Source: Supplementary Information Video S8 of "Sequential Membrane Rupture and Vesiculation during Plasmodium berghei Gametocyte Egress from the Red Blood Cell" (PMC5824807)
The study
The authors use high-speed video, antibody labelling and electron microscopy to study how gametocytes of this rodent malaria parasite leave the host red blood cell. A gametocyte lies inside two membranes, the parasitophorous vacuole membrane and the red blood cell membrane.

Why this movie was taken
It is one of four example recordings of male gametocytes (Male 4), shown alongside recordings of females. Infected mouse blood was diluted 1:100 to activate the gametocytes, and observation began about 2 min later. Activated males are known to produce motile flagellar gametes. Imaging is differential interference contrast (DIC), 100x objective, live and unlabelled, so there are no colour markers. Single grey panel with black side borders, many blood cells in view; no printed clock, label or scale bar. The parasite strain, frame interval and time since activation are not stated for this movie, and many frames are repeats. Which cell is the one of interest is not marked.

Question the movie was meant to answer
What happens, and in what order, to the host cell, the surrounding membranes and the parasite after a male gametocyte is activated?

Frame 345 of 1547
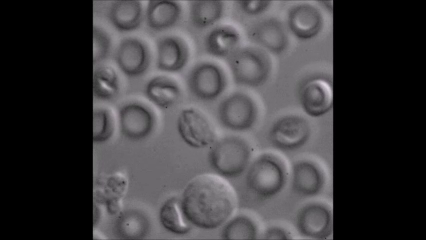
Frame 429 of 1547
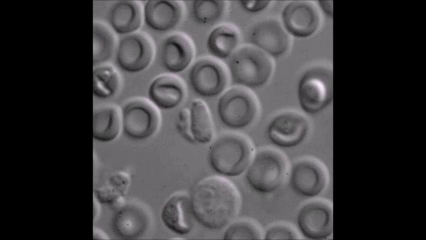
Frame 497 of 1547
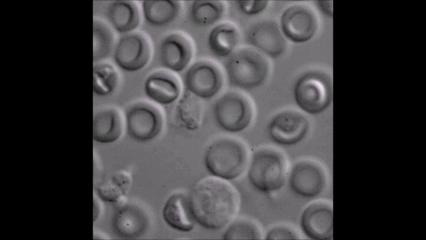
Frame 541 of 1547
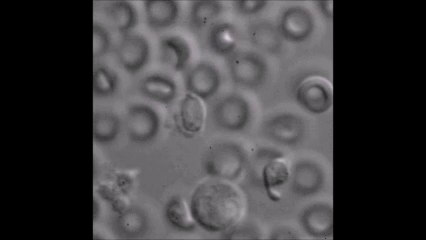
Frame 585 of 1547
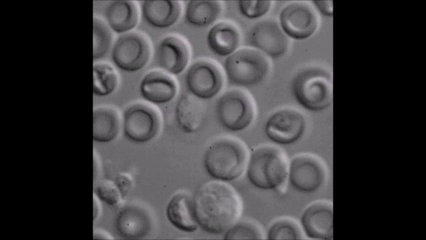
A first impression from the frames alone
Material on one flank looks beaded before its outer edge is lost, suggesting an inner membrane breaks up inside a still-closed outer one. Seen: a cleft separates a smooth body from a narrow beaded strip (398-429). The strip becomes a rounded pouch with a thin edge (442), and by 486 the pouch is a faint veil while adjacent discs stay crisp. Inference: the beads may be vesiculated vacuole membrane held in a host pocket, and the later loss of the edge may be the host membrane opening. That would place inner-membrane vesiculation before outer rupture within one cell, on one side only. A fold, a host remnant alone, or a change in cell height could mimic it. No membrane is resolved.

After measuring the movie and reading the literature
Vacuole vesicles inside the host cell before opening
Beside one male malaria parasite a lumpy strip swells into a pouch, which the paper itself already shows and labels as the inner membrane breaking into vesicles; the later fading of the pouch goes along with fading of the parasite itself, so it does not date the opening of the blood cell.

An activated male gametocyte must break two membranes: the vacuole membrane around it and the red cell membrane outside. The first reader saw a lumpy strip split off along one flank, round into a pouch and fade, and proposed that the inner membrane fragments inside a still-closed outer one.

No membrane label or focus series exists for this cell, so membrane identity, closure and height are untested. What follows concerns one cell.

The first half is seen. A cleft opens at about frame 376-391 and a strip with two or three lumps separates from a smoother body. The strip widens from 10 to 15.5 pixels between 394 and 454 and its outer edge moves outward. It has a thin rounded edge at 442-454, and separate vesicles lie at the same flank by 640-748. A parasite fold is therefore less likely than fragments held in a pocket. Two of five other movies clearly show one-sided vesicles within a rim, two are suggestive and one is not clear.

The second half is weaker. The pouch fades by about 460-466, but with boxes following the cell the parasite's bright edge falls from 51.6 to 23.6 and its inner texture from 10.7 to 7.0 while nearby discs stay at about 18. The bright edge returns at 634, when the discs are blurred. Crisp neighbours thus do not exclude a change in height or tilt. Some measurements go the other way: the body's dark edge hardly changes, strip depth halves between 430 and 460 while body depth is flat, and the pouch recovers only partly. Opening of the host membrane may contribute. The fading cannot date it.

The source paper contains the finding. Figure 2l is this cell at this stage, with an arrow on the strip and the caption that the vacuole membrane is vesiculated; 2m shows vesicles of both membranes beside it. The Results cite 2l for vesicles internal to the red cell membrane. Labelled vesicles inside an intact host rim (Fig. 5b; mutant, Fig. 7a), electron microscopy (Fig. 8a) and the one-sided model (Fig. 9) agree in other cells. Fig. S1a plots the intervals. The inner-first order was already accepted before this paper.

Verdict: strip and pouch confirmed, pouch-specific edge loss not shown. The inner-first reading is well supported, mainly by the paper's other cells, and already published for this very cell. Nothing biological is left as new. Separate live labels on both membranes, with a focus series, would settle the fading.

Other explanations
1. Fading is mainly host membrane opening or dispersal of the pouch contents (about 35%). For: strip depth halves while the body's dark edge is flat between 430 and 460; vesicles look free at 640-706. Against: the body's bright edge falls by about half too, then recovers.
2. Strip is a parasite fold or lobe (about 10%). For: unlabelled DIC cannot exclude it. Against: separate vesicles follow beside an intact body.
3. Host remnant only, or both membranes breaking together (about 15%). For: no label; paper describes later clusters as mixed (Fig. 2m). Against: expanding outer edge at 436-454.
4. Compression or repeated frames (under 2%): change is gradual over many frames.

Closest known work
PMC5824807 (opened; the source): same cell, same stage, same reading, with labels and electron microscopy in other cells. Left as new: only the unexplained contrast loss, which is not a biological result.
PMC5104695 (opened, passages): states that the vacuole membrane is lysed before the host membrane, citing earlier work; passages read do not show one-sided vesicles live.
PMC7349110 and PMC4194377 (not opened, abstract openings only): gamete egress in P. berghei and P. falciparum.

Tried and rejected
Fixed-box pouch contrast: contaminated by a neighbouring disc's glow; the tracked pouch-dark measure is affected likewise. Edge tracker outside 394-460: at its limits. First crop missed the cell; S1 close-up crop lost the cell after frame 133, so S1 rests on the wide view. Repeated or spliced frames: none found.

